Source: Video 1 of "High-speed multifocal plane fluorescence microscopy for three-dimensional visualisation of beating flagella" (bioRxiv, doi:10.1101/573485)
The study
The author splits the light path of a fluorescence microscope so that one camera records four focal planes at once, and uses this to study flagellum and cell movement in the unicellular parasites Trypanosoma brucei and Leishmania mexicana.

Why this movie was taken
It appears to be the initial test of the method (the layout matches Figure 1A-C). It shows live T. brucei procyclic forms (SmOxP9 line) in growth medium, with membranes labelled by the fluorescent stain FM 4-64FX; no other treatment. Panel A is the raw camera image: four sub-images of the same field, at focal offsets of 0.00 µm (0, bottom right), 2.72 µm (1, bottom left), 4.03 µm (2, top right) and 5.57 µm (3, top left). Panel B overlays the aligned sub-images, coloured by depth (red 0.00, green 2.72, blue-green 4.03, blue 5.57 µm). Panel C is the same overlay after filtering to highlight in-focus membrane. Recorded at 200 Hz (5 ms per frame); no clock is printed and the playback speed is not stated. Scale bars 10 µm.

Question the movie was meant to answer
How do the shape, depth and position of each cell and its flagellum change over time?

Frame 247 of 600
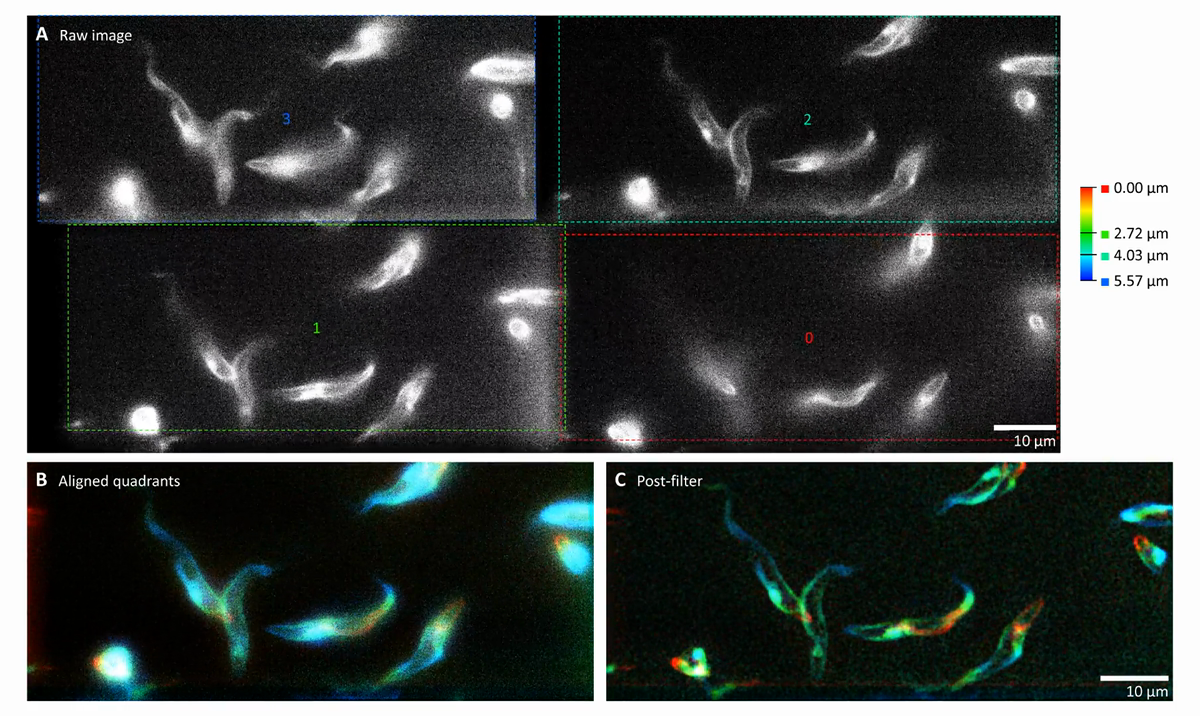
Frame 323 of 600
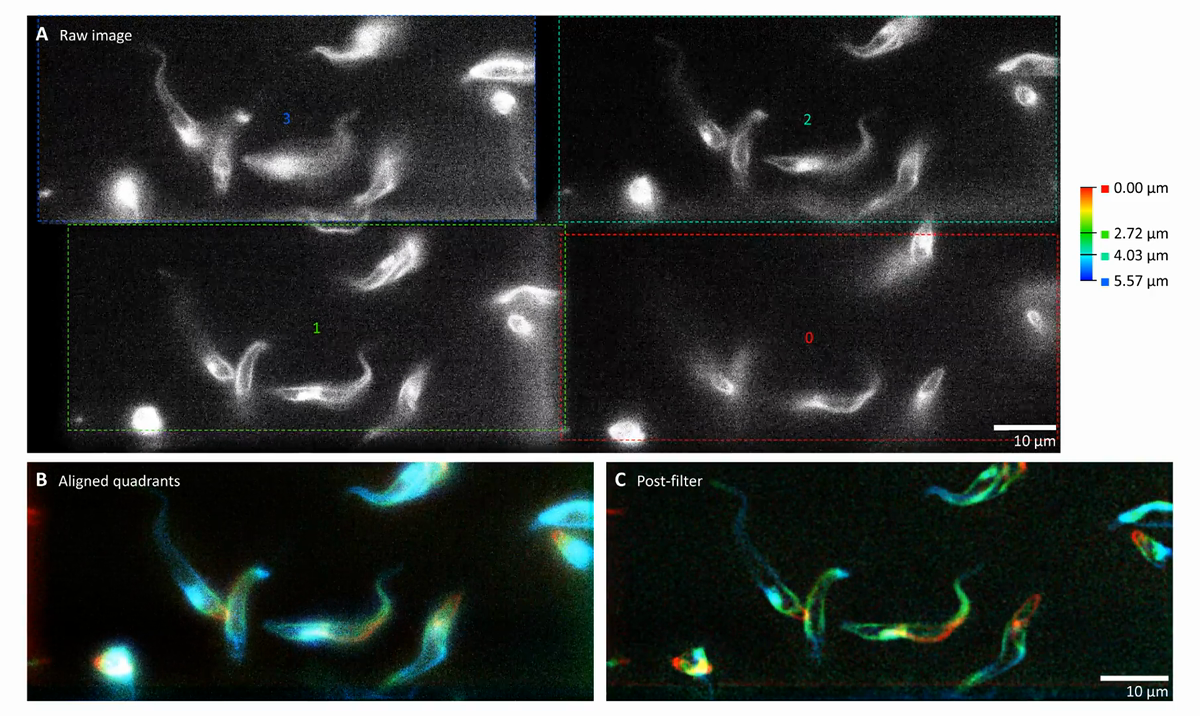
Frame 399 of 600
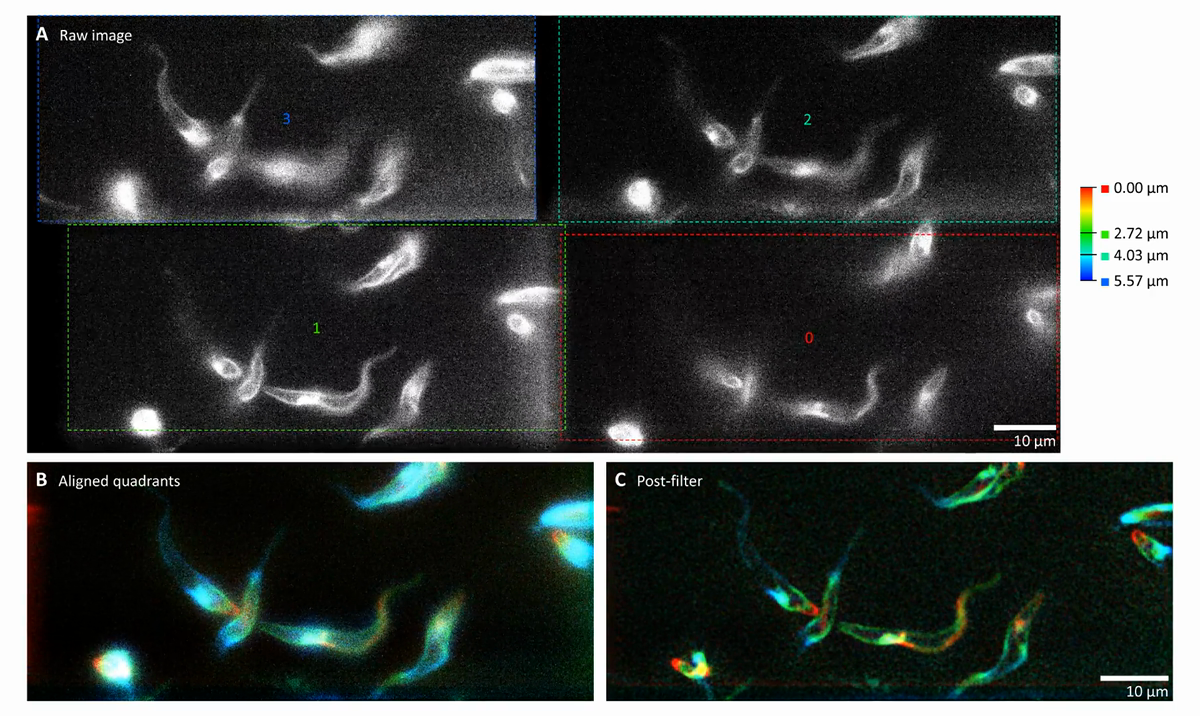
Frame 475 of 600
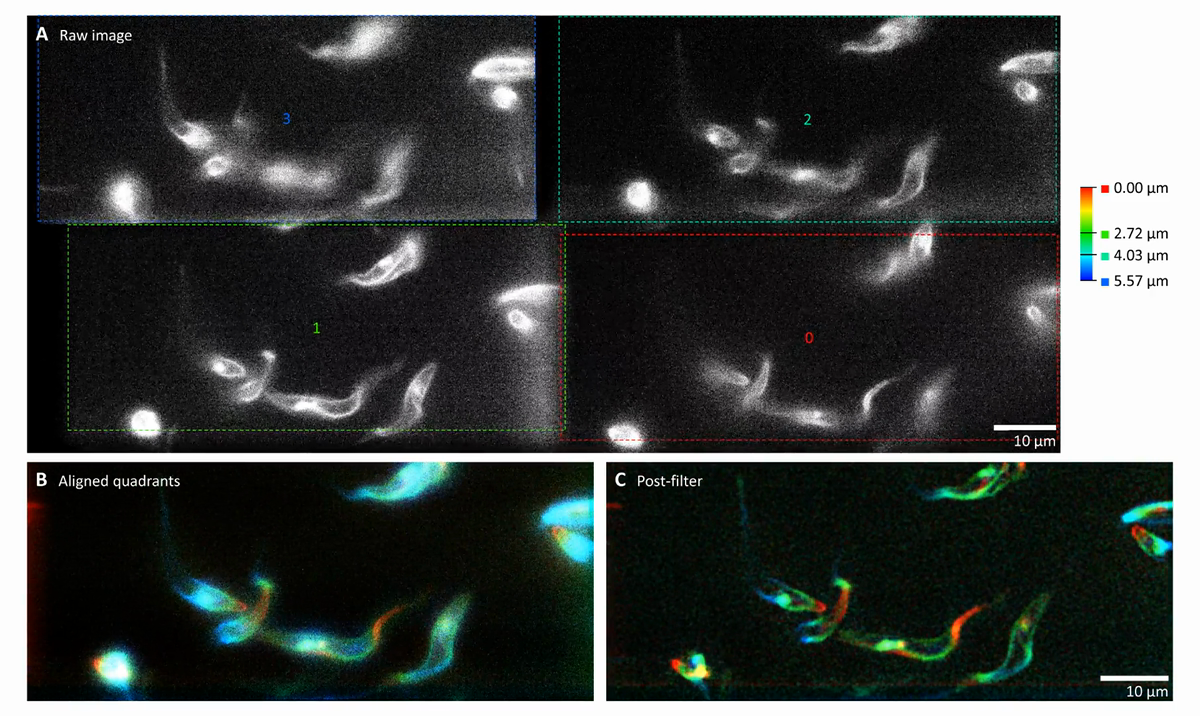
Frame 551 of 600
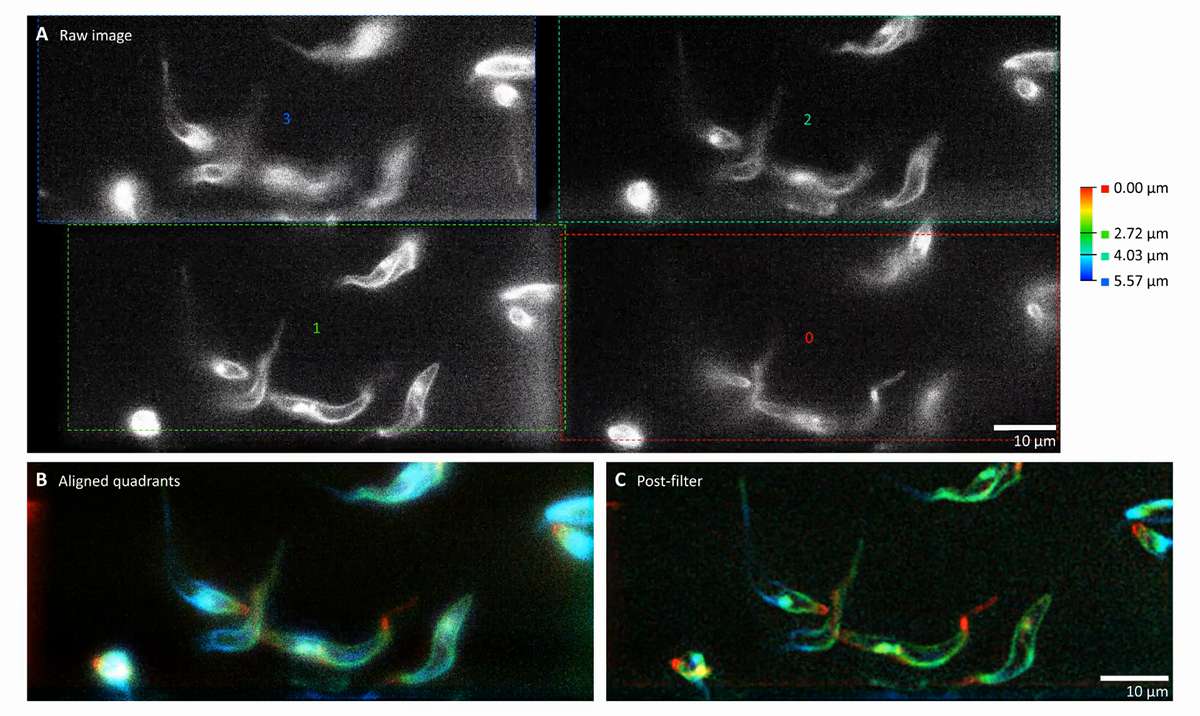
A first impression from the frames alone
Neighbour's flagellum repeats fully only after two bends (period-doubled beat). Frames: bends leave about every 125 ms, later about 150 ms, but larger and smaller or hooked and extended forms alternate, so the whole shape returns after about 250 ms and later about 300 ms. Inference: the axoneme may be in a subharmonic beating state, or successive bends may form in different planes. The central cell, filmed at the same time, mostly repeats every bend, which argues against a purely optical cause. The notes describe the alternation but do not explain it.

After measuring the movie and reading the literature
One trypanosome's reversed flagellum waves alternate in size
In one trypanosome with a reversed beat, waves leave along the flagellum about seven times a second but the full shape repeats only every second wave, and the rear of the cell moves mostly at that slower rhythm.

Procyclic trypanosomes normally drive waves from flagellar tip to base. When tumbling they reverse; the source paper found that most reversed cells beat only distally, with the proximal half locked, while a minority beat along the whole flagellum. The neighbour examined here is a reversed beater: its traced bends run base to tip.

What remains untested comes first. The proximal flagellum was not traced, contact with overlapping cells was not tested, and no surrogate statistics were run. The result is one cell of seven examined, and only one other cell, the central one, beats regularly enough to be a real negative.

The first reader's observation holds. From about frame 160 the neighbour's shape returns after two bends, not one: similarity peaks at lags of 51-52, later 57-59 frames, and is zero or negative near one bend. The central cell returns at every bend. The neighbour's spectrum has lines at T and 2T; the central cell's has no 2T peak, and clean background has about a hundredth of the power.

Two opposite half-strokes were not miscounted, because bends of the same sign return about every 29 frames. Six traced depth excursions alternate strong and weak, but six would do so by chance about one time in six. Curvature peaks do not alternate cleanly, and two early tangent maxima are equal. The longer recurrence record therefore carries the claim. Bends in different planes are not favoured: motions at T and 2T share nearly the same axis.

The new measurement is where the slow rhythm lies. The ratio of power at 2T to T is about 8 at the posterior, 7 in the body, 4-5 at the neck and below 1 in the mid free flagellum (map). Depth motion within the traced flagellum agrees, but three results do not: the tangent-angle ratio is flat along the arc, the slow share rises again distally, and the slow curvature phase jumps instead of travelling smoothly.

The preferred reading, at about 45%, is that every second wave recruits the proximal flagellum and body, so the paper's 'full' and 'partial' beats alternate in this cell. A period-doubled axoneme with body recoil, or a 3.5 Hz beat with a strong second harmonic, fits the spectra as well; 3-5 Hz is a published reversed rate. Coupling to the central cell, which beats near T, is not excluded.

Nine searches found no report of such alternation in a trypanosome. The nearest paper opened, PMC6737910, describes the two beat types in separate cells. Full 3D tracing of the paper's other tumbling cells would decide.

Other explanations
1. Subharmonic (period-doubled) state of the whole axoneme, with the posterior moved by recoil (about 25%). For: one-T recurrence in frames 1-120, 2T later; flat tangent ratio. Against: the half-frequency share is highest in the body. Early frames view the cell end-on, so onset is unproven.

2. An ordinary beat near 3.5 Hz with a strong second harmonic (about 15%). For: published procyclic reversed beats are 3-5 Hz; A3 has a 58-frame component. Against: two same-sign travelling bends per 2T. Spectra cannot separate this from 1 or from the best explanation.

3. Contact or hydrodynamic coupling with neighbours (about 10%). For: overlap in projection; relative phase to the central cell stays within 0.23 cycle over frames 150-450; the central cell's posterior also moves at 2T late on. Against: 0.7 cycle total slip over 50-550. The long cell's rhythm matches only in 150-310 (45-48 frames). Not excluded.

4. Successive bends in different planes, or a bihelical f/2f wave (under 5%). Main axes at T and 2T are nearly the same (x and -z), though neither is strictly linear (minor/major 0.24-0.55).

5. Optical artefact or stage motion (under 5%). The central cell has no 2T peak and bg2 is clean. Depth is from colour and nominal.

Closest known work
PMC6737910 (opened, passages) is nearest: the published form of this study, with partial and full reversed beats in different cells. Left as new: regular alternation within one cell, with the body moving mainly at half the distal wave rate.

PMC3499580 (opened, passages): bloodstream T. brucei, reversed beats at 13.1 Hz, irregular, hook-like, and superimposed waves of opposite direction. Differs: no regular alternation of same-direction waves in the passages read.

PMC5680276 (abstract only): human sperm, fundamental plus second harmonic; same spectral form, different cell.

PMC11971395 (abstract only): proximal-distal axoneme asymmetries set beat frequency; possible mechanism only.

PMC5383814 (abstract only): nonlinear flagellar model; period doubling not mentioned in the opening seen.

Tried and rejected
Counting opposite bends as separate beats: rejected by signed curvature. Orthogonal f/2f polarisation: not supported. Global flicker: rejected (bg2). Repeated frames: none found. Region 'bg' discarded as contaminated. Raw-quadrant depth: my guessed boxes needed offsets of about 20 px, so panel C colour was used. Tracing before frame 380 was not attempted, since the flagellum is steep in depth. Tip tracing often stops early. Second case in Video 2: not found. Not run: phase-randomised surrogates, proximal tracing, contact test in depth.

